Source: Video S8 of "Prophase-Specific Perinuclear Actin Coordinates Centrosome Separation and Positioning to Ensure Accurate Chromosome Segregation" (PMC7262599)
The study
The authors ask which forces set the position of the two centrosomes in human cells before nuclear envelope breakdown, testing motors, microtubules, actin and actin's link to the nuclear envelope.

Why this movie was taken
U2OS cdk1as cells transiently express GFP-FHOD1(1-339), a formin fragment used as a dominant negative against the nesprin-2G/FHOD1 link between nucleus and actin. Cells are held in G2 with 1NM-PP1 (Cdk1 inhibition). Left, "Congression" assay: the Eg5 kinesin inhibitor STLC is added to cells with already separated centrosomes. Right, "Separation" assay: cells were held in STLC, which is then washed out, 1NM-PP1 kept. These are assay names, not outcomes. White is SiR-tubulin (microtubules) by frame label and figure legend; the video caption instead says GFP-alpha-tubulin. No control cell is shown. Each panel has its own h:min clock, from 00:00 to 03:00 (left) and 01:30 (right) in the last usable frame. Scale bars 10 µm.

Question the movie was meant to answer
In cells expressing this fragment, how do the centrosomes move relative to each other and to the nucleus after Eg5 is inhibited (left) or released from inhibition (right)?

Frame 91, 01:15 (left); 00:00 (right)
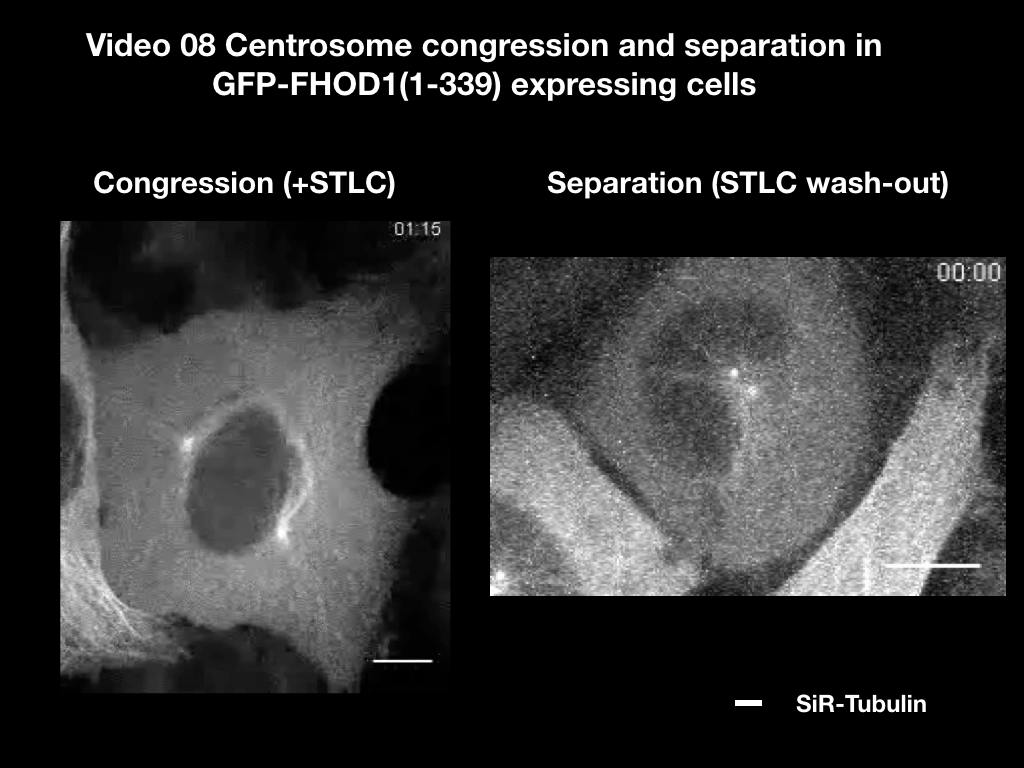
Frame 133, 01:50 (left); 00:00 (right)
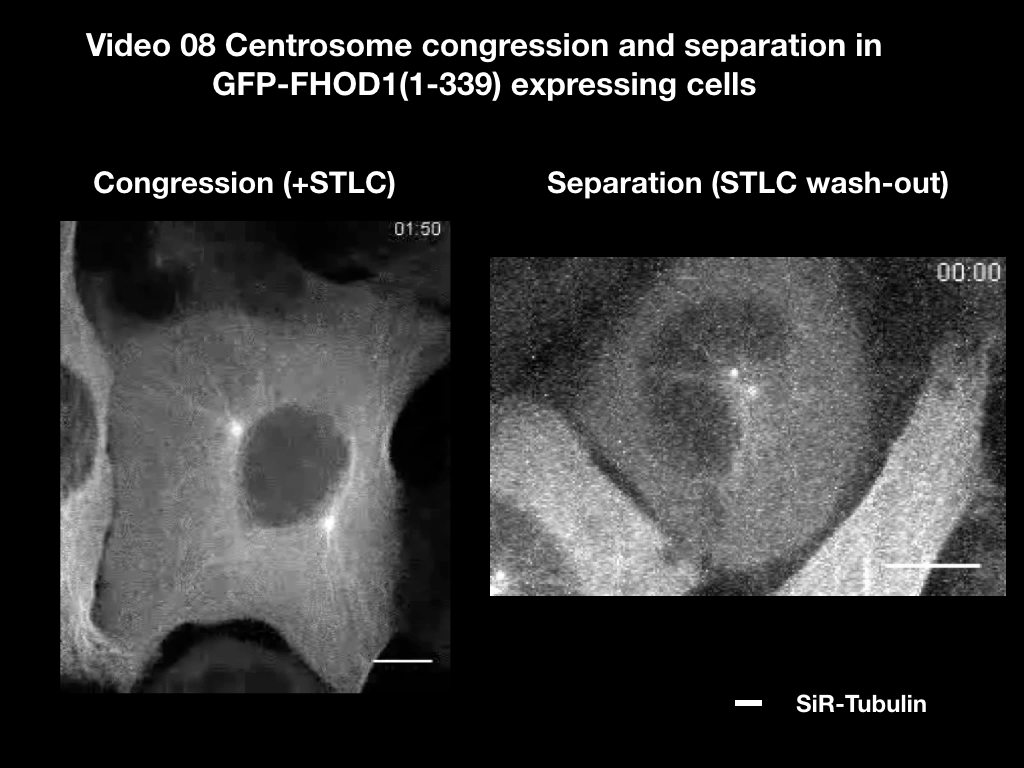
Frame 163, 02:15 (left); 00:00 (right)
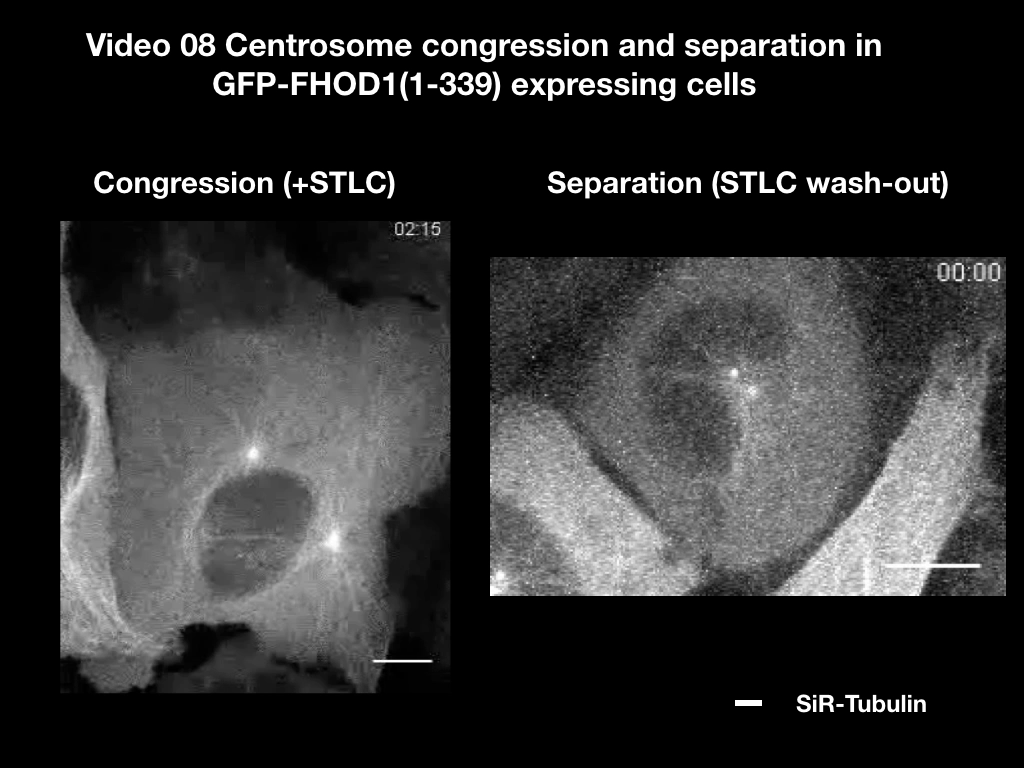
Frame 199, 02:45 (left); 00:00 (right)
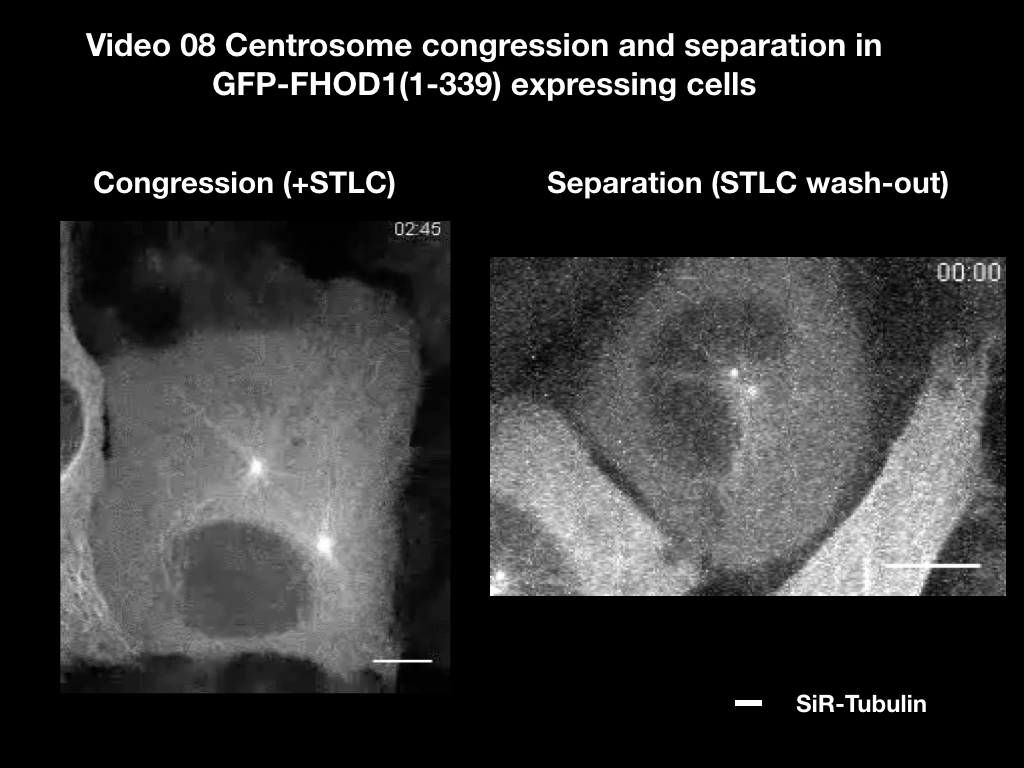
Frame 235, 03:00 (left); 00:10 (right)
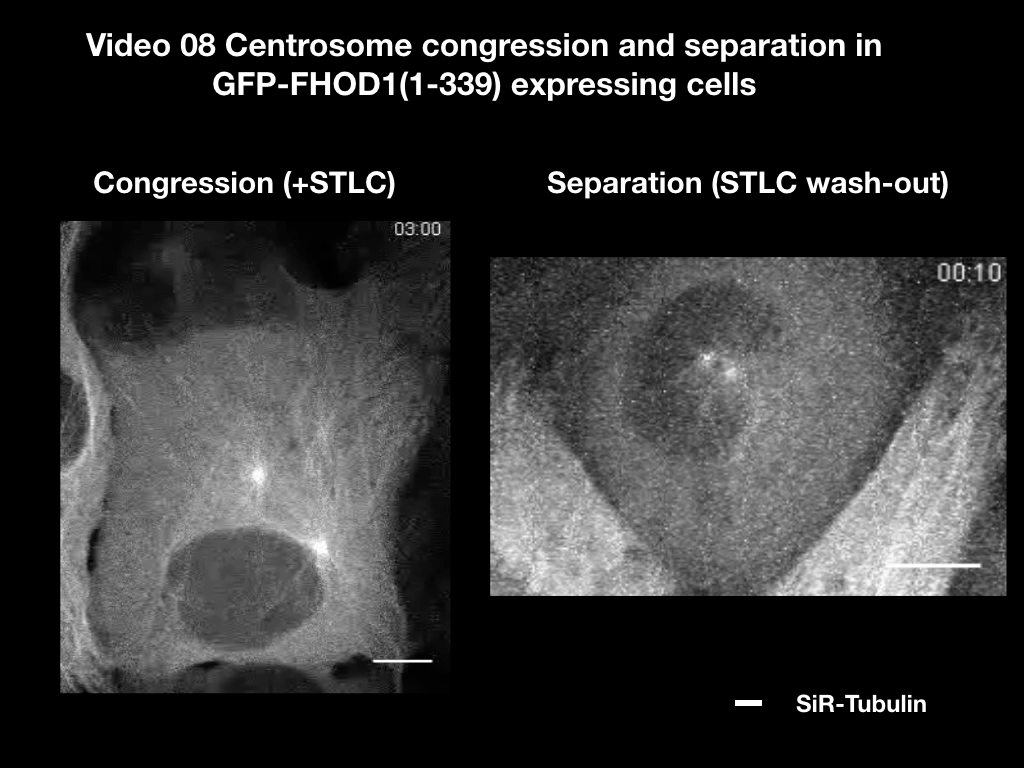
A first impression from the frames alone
The nucleus slides out from between the centrosomes, and only then do they begin a sustained approach. Seen: spacing holds at about 21-24 µm for roughly two hours. The nucleus then travels well over 10 µm toward the lower cell edge while the asters move only a few µm, and spacing falls to about 17 µm once the direct line between them is clear of the nucleus. Established: in other G2 cells, dynein at nuclear pores holds centrosomes to the envelope, and kinesin-1 can drive nucleus and centrosomes apart when dynein is lost. Inference: the nucleus, or nucleus-attached microtubules, may act as a clutch or spacer that stores the separation without Eg5. Weak nuclear anchoring under the fragment would then let the nucleus escape and the asters relax inward. The order in time is clear, but this is one cell and cause is unproven.

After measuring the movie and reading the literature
Nucleus slips aside as stalled centrosomes slowly approach
In one cell lacking a normal nucleus-actin link, two centrosomes stayed about 22 µm apart for two hours and then crept to 16 µm while the nucleus slid to the cell edge, but the approach began before the nucleus was out of the way.

This rests on one cell. The tests that could show cause (many cells, 3D tracking, moving the nucleus, removing dynein or kinesin-1) cannot be run on these movies. The one order test that could be run went against the first reader's sequence.

The reader saw a nucleus slide out from between two centrosomes that had kept their distance for two hours without Eg5, and proposed that the nucleus had held them apart. The events are real. I tracked both asters and the nuclear outline at all 37 time points. After an initial drop, spacing stayed at 21.97 ± 0.70 µm from 00:05 to 02:05, then fell to 16.1 µm by 03:00. The nucleus moved 22 µm from 01:50, against 8.6 and 4.3 µm for the asters. Tilt alone would need 15.7 µm of height difference, and the stacks are 7.7 µm deep.

The strict order fails. A breakpoint fit puts the start at 115-125 min. By 02:15-02:20 spacing was below every plateau value while about half the line between the asters still crossed the nucleus. The line cleared at 02:25, with 59% of the approach over, and the rate then halved. In the reader's favour, the nucleus's sideways drift began 15-20 min earlier, so a graded release is not excluded.

My own alternative, that one aster loses the envelope and is thereby freed, fails similarly: aster A was within 4.2 µm of the envelope for that same 59%. The approach is one-sided, A moving 5.5 µm inward and B 0.9 µm. Why the plateau ends is untested.

In 4 of 4 congressing cells of Videos S3, S5 and S6, centrosomes meet while overlapping the nucleus, though under the disc rather than at its edge, and not labelled as expressing the fragment. In the second fragment-expressing cell, with Eg5 active, the nucleus slides aside by eye while spacing doubles from 10.7 to 21.5 µm.

The paper shows this cell in Figure 6C and reports poor congression and centrosomes shifted off the envelope, but I found no measure of nuclear sliding. Its 02:00 panel looks like the movie at 02:25-02:30, so published timing is uncertain. Splinter et al., in the same cell line, found nuclei driven into cell corners through kinesin-1 after dynein loss, with unchanged spacing. LINC disruption also detaches centrosomes.

I judge this a new case of a known kind: failed congression with nucleus-centrosome separation. What is left as new is a late, one-sided approach overlapping nuclear exit, in one cell.

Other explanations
1. Nucleus as clutch or spacer, escape releases the asters (about 10%). For: nuclear drift starts first; spacing and chord fraction fall together; the plateau lasts while the chord is 71-87% nuclear. Against: approach starts with about 68% of the line still in the nucleus and is faster before clearance than after; 4 of 4 cells in S3, S5 and S6 congress over or under the nucleus, though in a different geometry. A graded version, in which partial exit lets a curved path shorten, is not excluded.

2. Common cause, such as a change in microtubule force or cell shape moving nucleus and A together (about 20%). For: asters look brighter from about 01:50 by eye; the lower cell edge fills in as the nucleus moves. Against: no recentring of the pair; its midpoint stays about 10 µm from the cell centroid from 02:00 to 02:45. Brightness was not measured.

3. Kinesin-1 pushes the nucleus away after weakened envelope dynein (would explain the nuclear motion, not the approach; about 30% as a contributor). For: dynein-depleted U2OS G2 cells push the nucleus into a cell corner at about 160 nm/min. Against: here 490 nm/min and only one aster is clearly left behind; motors untested.

4. Projection or focus change (about 5%). Needs 15.7 µm extra height difference against a 7.7 µm stack. The outline is least certain at 02:10-02:30, when a microtubule-crossed lobe appears.

5. Slow ordinary congression coinciding by chance (about 5-10%). The long plateau argues for a change near 02:00, but one cell cannot decide.

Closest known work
Nearest: PMC7262599 (source; passages and figures opened). Same: this very cell in Fig 6C, failed congression, centrosomes shifted off the envelope. Left over: the measured overlap of nuclear sliding with late, one-sided approach, in 1 cell.

PMC2850381 (passages opened; Splinter 2010): dynein-depleted U2OS late-G2 cells push the nucleus into a cell corner (~160 nm/min) away from the centrosomes, through kinesin-1. Same: cell line, stage, nucleus leaving the asters. Different: dynein loss with Eg5 active; inter-centrosome distance at NEB was unchanged (9.8 vs 9.8 µm), so nuclear exit did not collapse spacing there, though active Eg5 could have kept it. STLC suppresses the detachment after BICD2 loss, whereas this cell separates from its nucleus in STLC.

PMC10791920 (passages opened): DN-KASH in RPE-1 gives centrosome detachment from the envelope and less envelope dynactin. Different: general LINC block, no Eg5 inhibition found in the passages read.

PMC10140047 (passages opened): BICD2 loss detaches centrosomes from the nucleus in G2/prophase HeLa; no Eg5-inhibited approach in the passages read.

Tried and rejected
My own first idea, that loss of envelope contact by A triggers the approach, fails on order: A passed 6 µm from the envelope only at 02:30, after 59% of the approach. Automatic local-threshold segmentation failed in many frames and missed a faint lobe at 02:10-02:20; replaced by radial edge tracking and hand outlines. Recentring on the cell centroid was tested and not supported; cell masks fail at 02:50-02:55. First spot detection in S3 picked up text and was redone. Ring detection in S5 fails once the rings merge and one image is shifted, so only points to 00:54 were used. S4 was opened but not measured. S6 was judged by eye. Five literature searches found no paper reporting spacing loss triggered by nuclear escape.

